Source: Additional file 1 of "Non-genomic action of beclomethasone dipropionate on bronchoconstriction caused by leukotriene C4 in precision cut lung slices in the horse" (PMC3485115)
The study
The authors cut living slices (8 mm across, 400 µm thick) from the agarose-filled accessory lung lobe of horses euthanised for reasons unrelated to lung disease. Each slice has a terminal bronchiolus at its centre, cut perpendicular to its axis. They apply the inflammatory mediator leukotriene C4 (LTC4) and measure the bronchiolar lumen area, with or without prior incubation with the glucocorticoid beclomethasone dipropionate.

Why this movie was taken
It is a visual example of the LTC4 application procedure. The caption gives LTC4 at 10^-13 mol/l; in the full procedure the concentration was raised every two minutes from 10^-15 to 10^-8 mol/l. It is cited at the first LTC4 series, before any beclomethasone, so the slice is probably untreated, but this is not stated for the movie. The view is a single panel of an apparently unstained slice in transmitted light, with no fluorescent marker. Still images in the paper were taken at 100x; magnification, frame interval, duration and moment of LTC4 addition are not given for the movie.

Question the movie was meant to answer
Does the bronchiolar lumen change after LTC4 is applied, and if so how?

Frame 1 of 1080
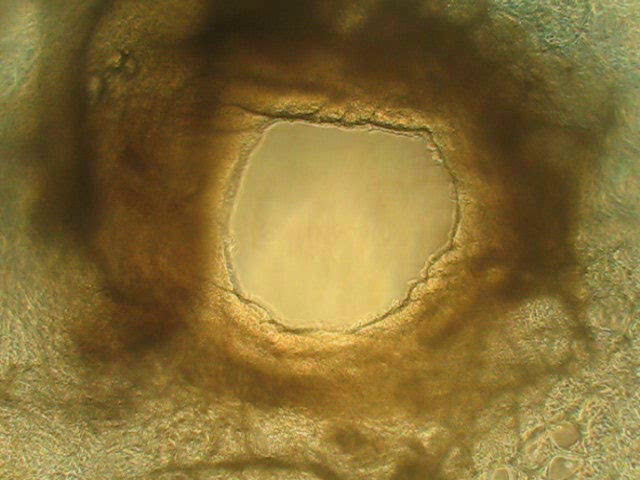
The terminal bronchiole is relaxed, or at most lightly toned: its lumen is wide and its inner lining only shallowly creased. The epithelium borders the lumen as a thin, slightly ruffled edge. The dense tissue around it should contain the smooth muscle and connective tissue, which 400 µm of unstained slice merges into one light-absorbing band. Farther out, the paler, lacy tissue is probably alveolar parenchyma, held inflated by agarose. Its septa normally attach to the outer airway wall and pull it open, so the calibre reflects muscle force working against this elastic tethering. The slightly angular outline suggests uneven tension or wall stiffness around the ring, though cutting could also cause it.

LTC4 is a cysteinyl leukotriene released by mast cells and eosinophils. In airways of other species, it and its product LTD4 act on smooth muscle CysLT1 receptors, raising calcium and activating myosin light chain kinase, so that myosin pulls on actin. The slice has lost its circulation and central nerve input, so the experiment asks how the local wall itself responds. If the muscle ring shortens, the lumen should narrow and the epithelium should fold more deeply. One frame cannot show whether the muscle is responsive, or whether LTC4 is already present.

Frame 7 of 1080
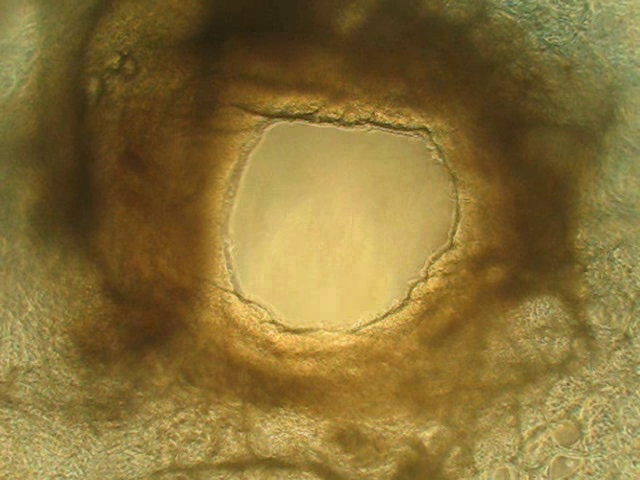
The bronchiole holds its calibre over these six frames: the epithelial edge keeps the same outline, crease for crease, and the surrounding wall and parenchyma stay in register with it. The smooth muscle ring is therefore not measurably shortening or lengthening, and its force, whether near zero or a steady low tone, is balanced by the stiffness of the wall and the pull of the agarose-supported parenchyma.

This gives a steady starting size against which later narrowing can be judged, but it says little about LTC4. The frame interval and moment of addition are unknown, so the mediator may be absent, still diffusing into the slice, or bound without enough signalling to raise force. In airway muscle generally, the steps from receptor to calcium to myosin phosphorylation take seconds, and visible shortening against a load usually takes longer, so such a brief stillness cannot be read as unresponsiveness.

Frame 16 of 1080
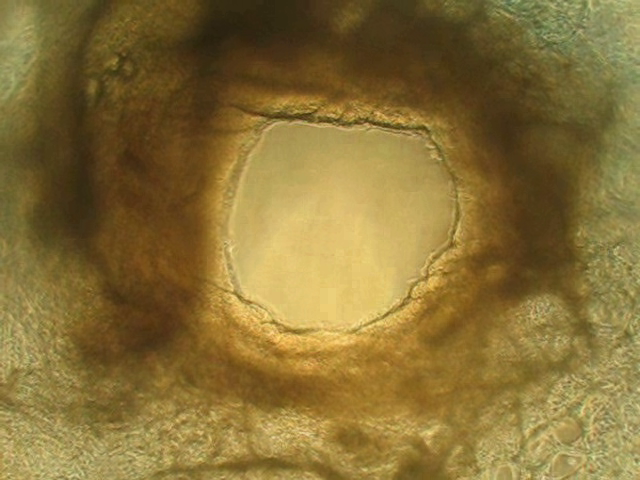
The bronchiole is still at rest: the epithelial edge keeps the same outline and shallow creases, and the wall shows no inward pull on the neighbouring parenchyma. The smooth muscle is therefore neither shortening nor relaxing by a visible amount, and the balance with the elastic tethering holds. The slight shift in brightness inside the lumen comes without any movement of its border, so it is not a change in calibre.

The steadiness also argues against spontaneous rhythmic contraction fast enough to show over these few frames, though slower tone changes remain possible. A muscle ring can raise some force without shortening if the load matches it, so unchanged lumen area does not rule out early LTC4 signalling, if the mediator is present at all.

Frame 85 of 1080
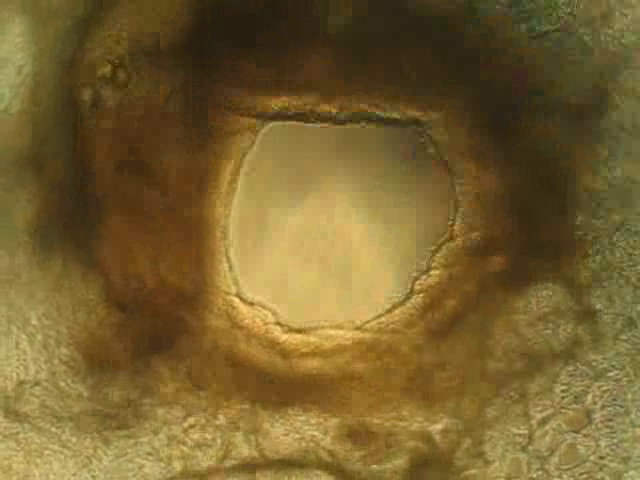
The bronchiole still holds its resting calibre: its lumen area stays within about one percent of the starting value wherever the edge is in focus. The epithelium keeps its flattened stretch along one side and its shallow creases on the opposite side, so the smooth muscle has not visibly shortened against its elastic load.

Until about frame 49 airway, wall and parenchyma turn together as one rigid piece, nearly two degrees since frame 16, without converging. The slice is therefore loosely held, and this passive motion must not be read as contraction. From about frame 51 the slice is jolted to and fro and briefly blurs. A few frames later a shadow begins to darken and clear repeatedly, deepest over the parenchyma on one side, while the lumen keeps its size. A pipette or hand at the bath would explain both, so LTC4 may be going in at any time from about frame 51, though the frames do not prove it. If so, the mediator must still mix through the bath and diffuse into the tissue to reach the muscle. Continued stillness would then be a lag and not yet a lack of response.

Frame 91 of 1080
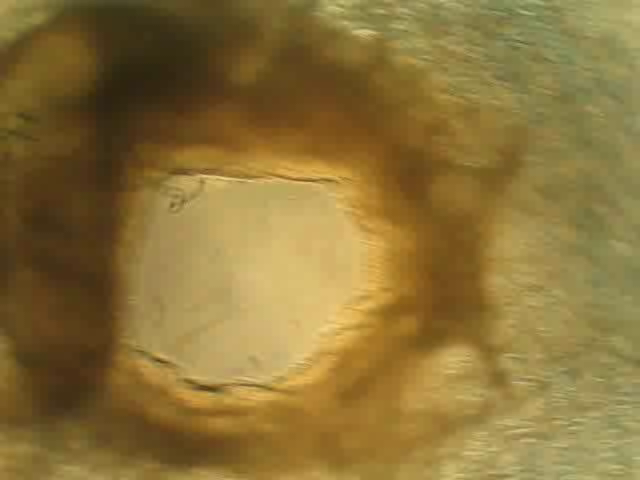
The bronchiole is carried along passively as the whole slice shifts and drops out of focus; its muscle is not contracting. Lumen, wall and neighbouring parenchyma are displaced together between frames 87 and 89, and the parenchyma is still smeared by motion at frame 91, whereas a shortening muscle ring would draw the wall inward toward its own centre. The lumen keeps its resting area to within the few percent that the blur allows, and its flattened side is still there, so there is no sign of constriction.

Fluid pushed into the bath could do this to a loosely held slice. The preceding jolt and shadow fit a pipette, and the pattern of light across the lumen changes at the same moment, as it would if the fluid surface above the slice had changed. This is probably the LTC4 addition, although a handling bump or a cut in the recording cannot be excluded. The small curl now seen in the lumen is dirt or loose debris and says nothing about muscle tone.

The blur hides fine epithelial folds and makes area unreliable, so any response must be judged once the slice settles and refocuses.

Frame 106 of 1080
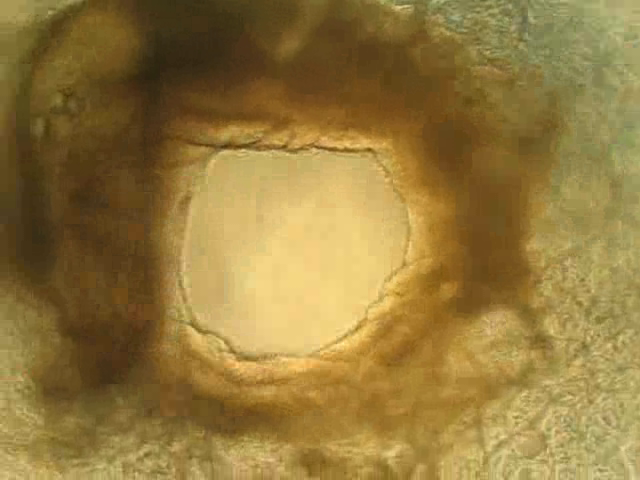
The bronchiole comes back into focus without having constricted: its lumen area equals the resting value, and the epithelium shows the same flattened side and shallow creases. The finer crinkles along the flat side are newly resolved by focus, so they are not evidence of muscle shortening. The slice is still shifted to and fro, with lumen, wall and parenchyma moving together, as when an outside push rocks a loosely held slice.

Fluid is probably moving through the bath, since a small particle appears in the lumen and is soon gone. This fits a recent LTC4 addition but does not prove it. If LTC4 is present, stirring would speed its delivery to the exposed tissue, though diffusion inside the slice remains, and 10^-13 mol/l may activate too few receptors to overcome the elastic load. Half-maximal LTD4 concentrations in sheep lung slices are about 2x10^-10 to 10^-8 mol/l (PMC4167544).

The curl in the lumen keeps its place while the slice moves, so it is probably dirt on the dish or optics.

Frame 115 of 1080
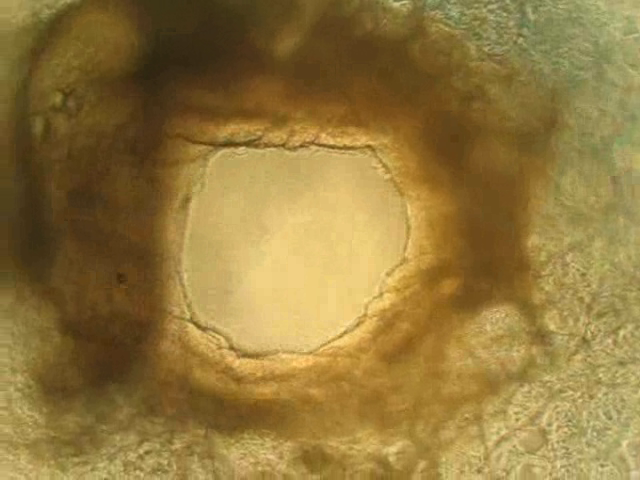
The bronchiole has at most just begun to constrict: its lumen area is only one to two percent below the resting value, and the surrounding wall has closed in by about half a percent. The loss runs steadily over frames 107 to 115, which hints at the first shortening of the muscle ring, but rocking and refocusing alone shift the measured area by as much. The slice still moves slightly back and forth with opposite sides of the epithelium travelling together, so nearly all of this motion is passive. The creases along the lower border look crisper without reaching deeper into the lumen, as expected from a small change of focus or tilt.

A dark speck emerges over the dense wall and sharpens, while drifting partly independently of the tissue beneath it. It is probably debris settling through the fluid onto the slice, so the bath is likely still moving after the disturbance. That fits a recent LTC4 addition without proving it. If LTC4 is present, receptor signalling has so far produced little or no more muscle force than the wall's stiffness and the parenchymal tethering can resist.

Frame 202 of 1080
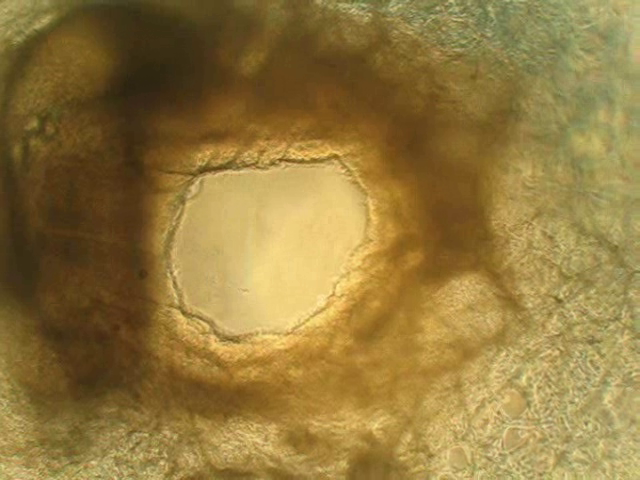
The bronchiole has now clearly constricted: its smooth muscle has shortened enough to overcome the elastic load. Since frame 115 the lumen has lost about 15% of its width and height and nearly a third of its area, leaving roughly 68% of the resting area. The rocking has stopped, but the slice still drifts sideways and turns by about four degrees. Neither motion can explain the narrowing, because opposite sides of the outer wall have closed in by about a tenth and the tethered parenchyma has been drawn in after them. Refocusing or tilt would not produce that convergence.

The epithelium looks more crinkled along the lower oblique border, as expected when a lining buckles inside a shrinking ring. The narrowing began gradually as the slice settled and has run at an almost constant pace, about a third of a percent of the resting area per frame, with no sign yet of slowing. That is a tonic contraction still in full progress and not a twitch.

The lag after the probable addition fits LTC4 diffusing in and acting, directly or as LTD4, through cysteinyl-leukotriene receptors to raise calcium and activate myosin. Without a control, contraction triggered by the mechanical disturbance remains possible.

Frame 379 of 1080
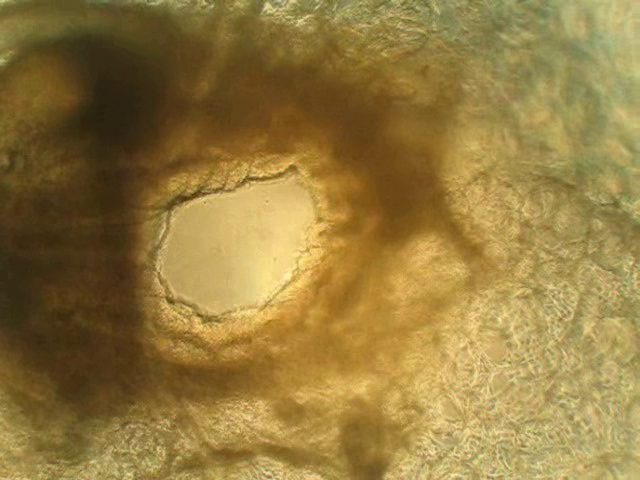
The bronchiole has constricted much further: its smooth muscle has kept shortening against a load that should stiffen as the parenchyma is stretched. Since frame 202 the lumen has lost almost 40% of its remaining area, leaving about 41% of the resting area. It closes more along its short axis (about a quarter) than along its long axis (about a sixth), so the once nearly round lumen is becoming an oval. Opposite sides of the outer wall have closed in further and the parenchyma follows, so the force is reaching the tethering septa. The epithelium is buckling into scalloped folds on the parenchymal side, with creases running out into the wall, as a lining does when its muscle ring shrinks faster than it can.

The pace has fallen to less than half of what it was up to frame 202, yet the last 15 or so frames still cost about three percent of the area, so this is not a plateau.

Such sustained narrowing fits continuing receptor drive better than a brief mechanical twitch. In mouse lung slices, the frequency of calcium oscillations and the calcium sensitivity of the contractile machinery together set airway contraction (PMC10279852); this probably applies here. Without a control, LTC4 remains the likely but unproven cause.

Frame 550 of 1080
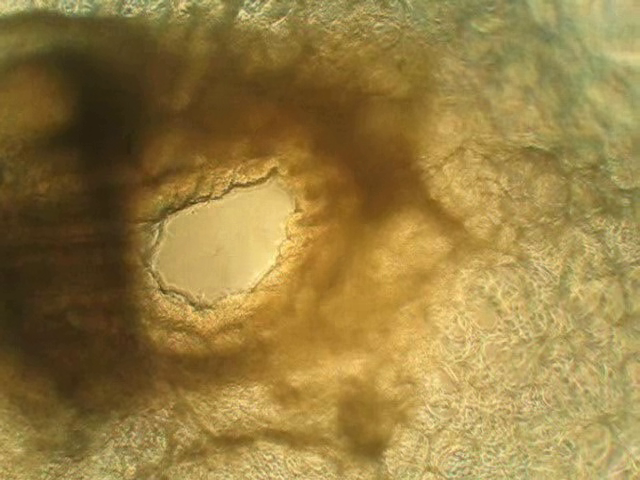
The bronchiole is still constricting, but more slowly: its smooth muscle has taken up roughly another tenth of the lumen's width and height, or just over a quarter of the area left at frame 379. That leaves about 30% of the resting area. The narrowing is smooth, with no re-widening, and again greatest along the short axis. The pace per frame is less than half of that between frames 202 and 379.

The muscle is probably approaching a balance of forces. As airway muscle shortens, it generally generates less force, while stretched parenchyma and the folding lining resist more. The outer wall has drawn in to about 70% of its starting diameter and the tissue farther out to about 80%, so the movement is passed outward but fades with distance. The tissue between is being stretched radially, which loads the muscle. The epithelium on the parenchymal side is gathered into tighter scallops, consistent with a rising folding load too.

Slow shortening without visible relaxation suggests sustained activation, probably with slowly cycling myosin bridges holding the gain. Persistent LTC4, or LTD4 made from it, could supply that drive, but the frames cannot distinguish one dose from several.

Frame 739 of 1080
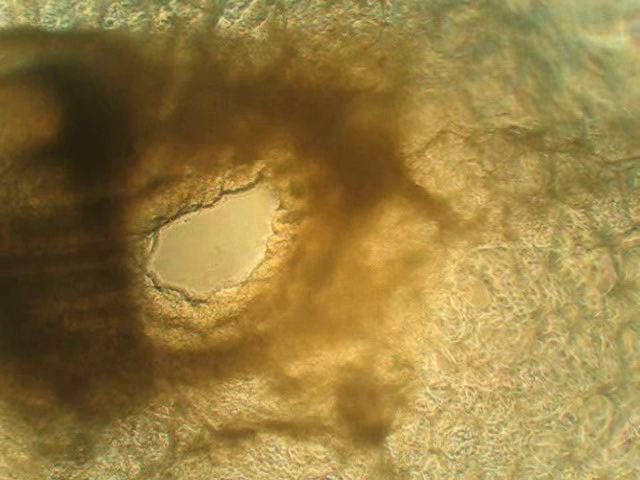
The bronchiole is still narrowing slowly, so its smooth muscle remains activated and is not relaxing. Since frame 550 the lumen has lost roughly another tenth of both width and height, about a fifth of its remaining area, leaving just under a quarter of the resting area. The lumen narrows smoothly, without re-widening.

The outer wall and the parenchyma around it have closed in further on all sides. The wall is therefore still passing its shortening outward to the tethering septa, which are yielding but not halting it. The epithelium stays gathered in tight scallops on the parenchymal side.

The pace per frame is about half of that between frames 379 and 550, so the muscle is moving toward a balance with its load without having reached it. Persisting receptor drive could explain why it still shortens, since LTC4 breakdown elsewhere yields LTD4, the strongest ligand at CysLT1, and then the weaker LTE4 (PMC5515036). Fresh doses could also sustain it, and fading drive could contribute to the slowing.

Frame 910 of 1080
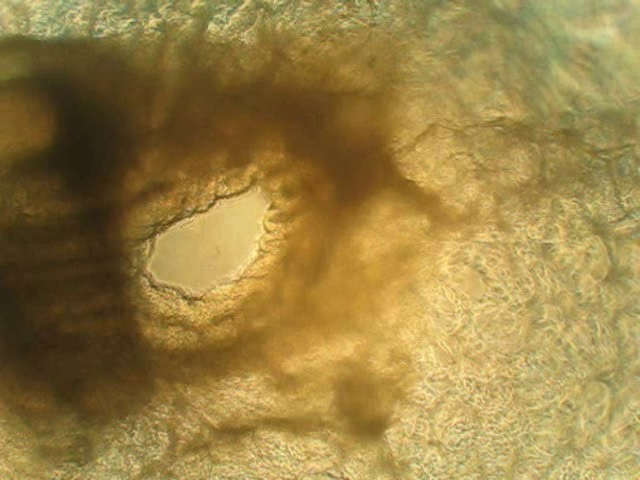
The bronchiole is still constricting, but its smooth muscle is again shortening more slowly, at about half the pace of the previous stretch. Since frame 739 the lumen has lost only about a twentieth of its width and height, roughly an eighth of its remaining area, leaving about a fifth of the resting area. It shows no re-widening.

The tissue on opposite sides of the airway has converged slightly further, so the tethering septa are still yielding. Most of the remaining narrowing is along the short axis, and the lumen is now an oval about 1.7 times as long as broad. The epithelium on the parenchymal side is packed into tighter scallops, with sharper creases running into the wall, and the crowded folds probably add resistance to the stretched septa.

The muscle therefore looks closer to a balance between falling force at short length and rising load. Fading receptor drive could also slow it, but without relaxation the myosin is evidently still holding tension. LTC4 remains the likely stimulus, unproven without a control.

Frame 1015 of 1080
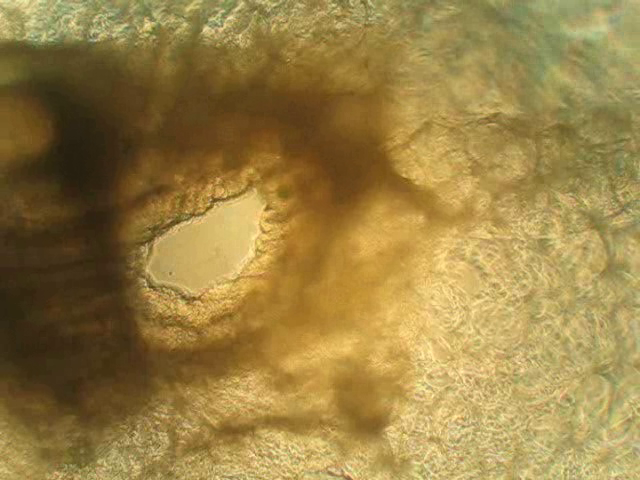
The bronchiole is near its smallest size but still creeping smaller, so its smooth muscle is shortening very slowly and not simply holding. Since frame 910 the lumen has lost about six percent of its remaining area, leaving just under a fifth of the resting area. The small loss comes mainly from the epithelium on the parenchymal side, which stays tightly scalloped. The surrounding wall has closed in by another one to two percent, so it keeps its pull on the tissue outside.

The muscle is therefore close to balancing its load without having quite reached balance. The lack of relaxation fits slowly cycling myosin bridges. In isolated airway muscle, bridge cycling does slow while force is held, possibly through remodelling of the cytoskeleton and not the classical latch state (PMC7435030).

The far parenchyma beyond the airway darkens between about frames 977 and 999 and then clears, with no jump in the tissue, so this is a passing shadow. The newly visible alveolar septum farther out probably reflects a change in recorded detail or focus. Small specks over the lumen and wall are probably drifting debris. None of these establishes a fresh LTC4 addition.

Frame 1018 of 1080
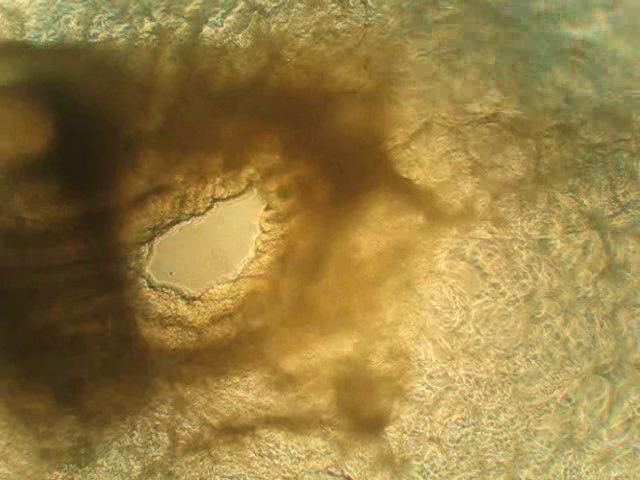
The bronchiole shows no visible change over these three frames. The epithelial edge keeps the same outline and tight scallops, and the dense wall and adjoining parenchyma stay in place around it. The smooth muscle is therefore neither shortening further nor relaxing measurably in this time, and its force nearly matches the resistance of the folded lining and stretched septa. So short an interval can neither confirm a plateau nor show whether LTC4 drive is fading, because slowly cycling myosin bridges could probably hold this length either way.

The far alveolar parenchyma dims by about a tenth and loses some fine texture, and the recently visible septum looks fainter, but their positions do not shift. This is a change in the light reaching that tissue and not a release of tethering tension, which supports the earlier reading that the septum's appearance was not a tissue response.

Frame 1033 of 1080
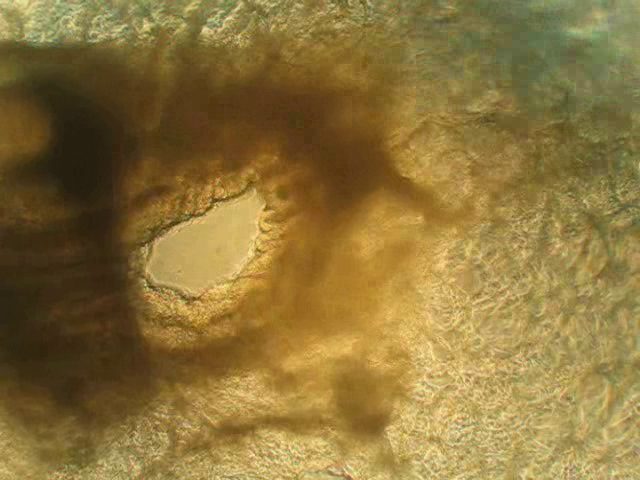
The bronchiole holds its constriction: the epithelial edge keeps the same outline and tight scallops, and the wall and nearby parenchyma stay in place. The smooth muscle is neither visibly shortening nor giving way, so its force still matches the load from the folded lining and stretched septa. This lengthens the near-steady stretch begun around frame 1015, but it is still too short to show whether the muscle has reached its limit or is creeping below detection.

The alveolar parenchyma on the far side, away from the dense dark band, dims gradually and loses fine texture without its septa moving, so this is shading or lost image detail and not collapse or stretch of the tissue. It somewhat resembles the shadow before the earlier disturbance, so a pipette or a change in the fluid above the slice is possible, but nothing here shows a new LTC4 dose. The fading speck in the lumen is probably debris and says nothing about muscle tone.

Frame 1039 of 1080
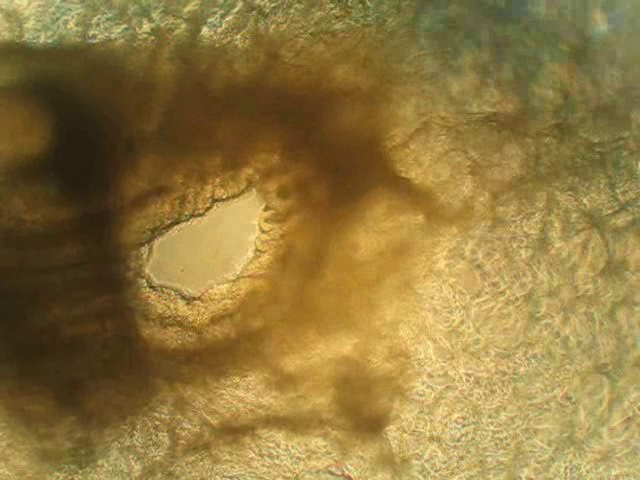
The bronchiole holds its constriction without measurable change: the epithelium keeps the same outline and tight scallops, and the dense wall around it stays in place. The smooth muscle neither shortens nor gives way, so its tension still balances the resistance of the folded lining and stretched septa. Six more frames extend the steady stretch only slightly, and they cannot separate continuing LTC4 receptor drive from force held by slowly cycling myosin bridges.

The alveolar parenchyma away from the dense dark band brightens a little and regains some fine texture, while its septa keep their positions. The tissue is therefore not re-inflating or being released from the airway's pull. This partial return supports reading the earlier dimming as a passing optical change, and with no tissue displacement like that seen around frame 91, there is still no evidence of a new dose reaching the slice.

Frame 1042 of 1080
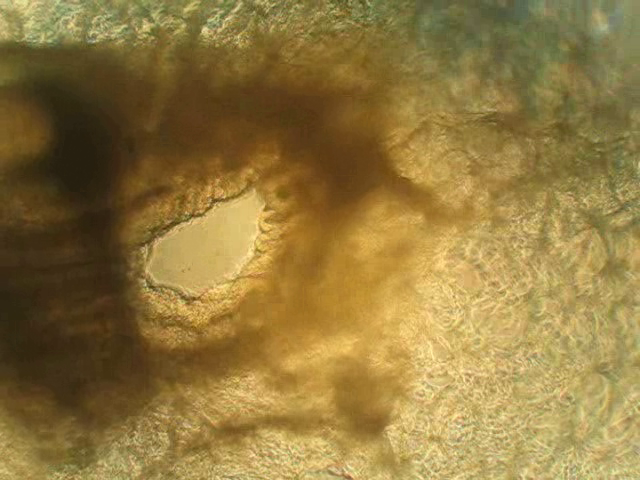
The bronchiole holds its constriction over these three frames: the epithelium keeps the same outline and tight scallops, and neither the dense wall nor the nearest parenchyma moves toward or away from the lumen. The smooth muscle is therefore neither shortening nor relaxing measurably, and its tension nearly matches the load from the folded lining and stretched septa. So brief a hold adds little to the case for a plateau and cannot show whether LTC4 signalling persists.

The distant alveolar parenchyma regains fine texture within about one frame while its septa stay in place, too abruptly and with too little displacement for re-inflation or a release of tethering. The small specks in the lumen also become clearer. That step is probably a refresh of recorded detail. The most distant parenchyma nevertheless stays dim while the airway and the tissue on its other side keep their brightness, so a shadow from something above the slice is probably still present. It is not evidence of another dose.

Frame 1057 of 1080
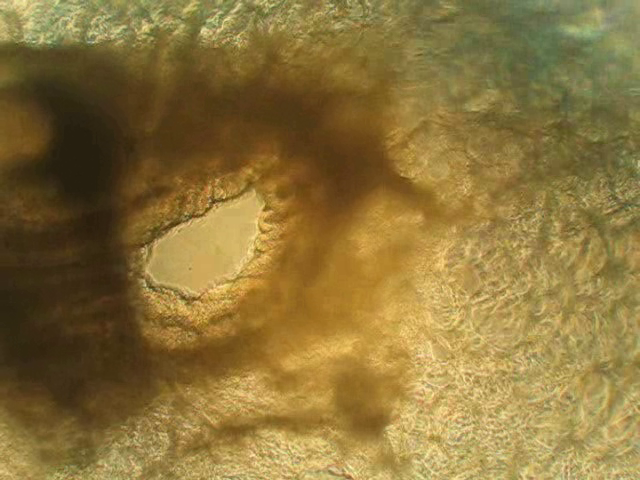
The bronchiole shows no visible change over these 15 frames: the epithelium keeps the same outline and tight scallops, and the dense wall and adjoining parenchyma stay in place. Across the 40 or so frames since frame 1015, however, the lumen has lost two to three percent of its area, about the same pace as between frames 910 and 1015. The muscle is therefore still creeping shorter and has not reached a true plateau, although the folded lining and stretched septa almost match its tension. The lack of re-widening also shows that the wall has not begun to relax, whether LTC4 signalling continues or slowly cycling myosin bridges are holding the force.

The far parenchyma dims further near frame 1049 and partly recovers, with abrupt changes of texture, while its main septa and the airway edge stay put. This is most simply a shadow above the slice, with some refresh of recorded detail, and not altered tethering or a demonstrated fresh dose.

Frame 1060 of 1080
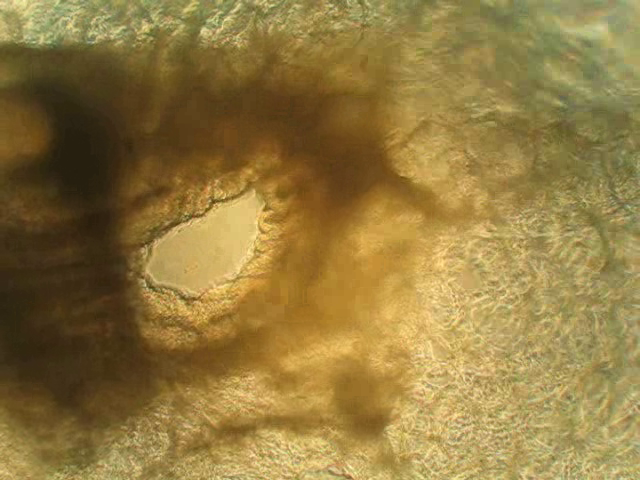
The bronchiole holds its constriction over these three frames: the epithelium keeps the same outline and tight scallops, and the dense wall and adjoining parenchyma neither close in nor pull back. The smooth muscle is therefore neither shortening nor yielding measurably in so short a time, with its tension nearly matched by the folded lining and stretched septa. So short a hold adds little on whether LTC4 signalling persists or slowly cycling myosin bridges carry the force.

The far alveolar parenchyma brightens progressively, by about a fifth in its most distant part, and a curved septum there stands out more, while the tissue landmarks stay in place. The septa are therefore not being re-inflated or released from the airway's pull; the shadow over that side is clearing. Something may have passed through the light path above the bath, but with no tissue displacement like that near frame 91, a new dose is not shown.

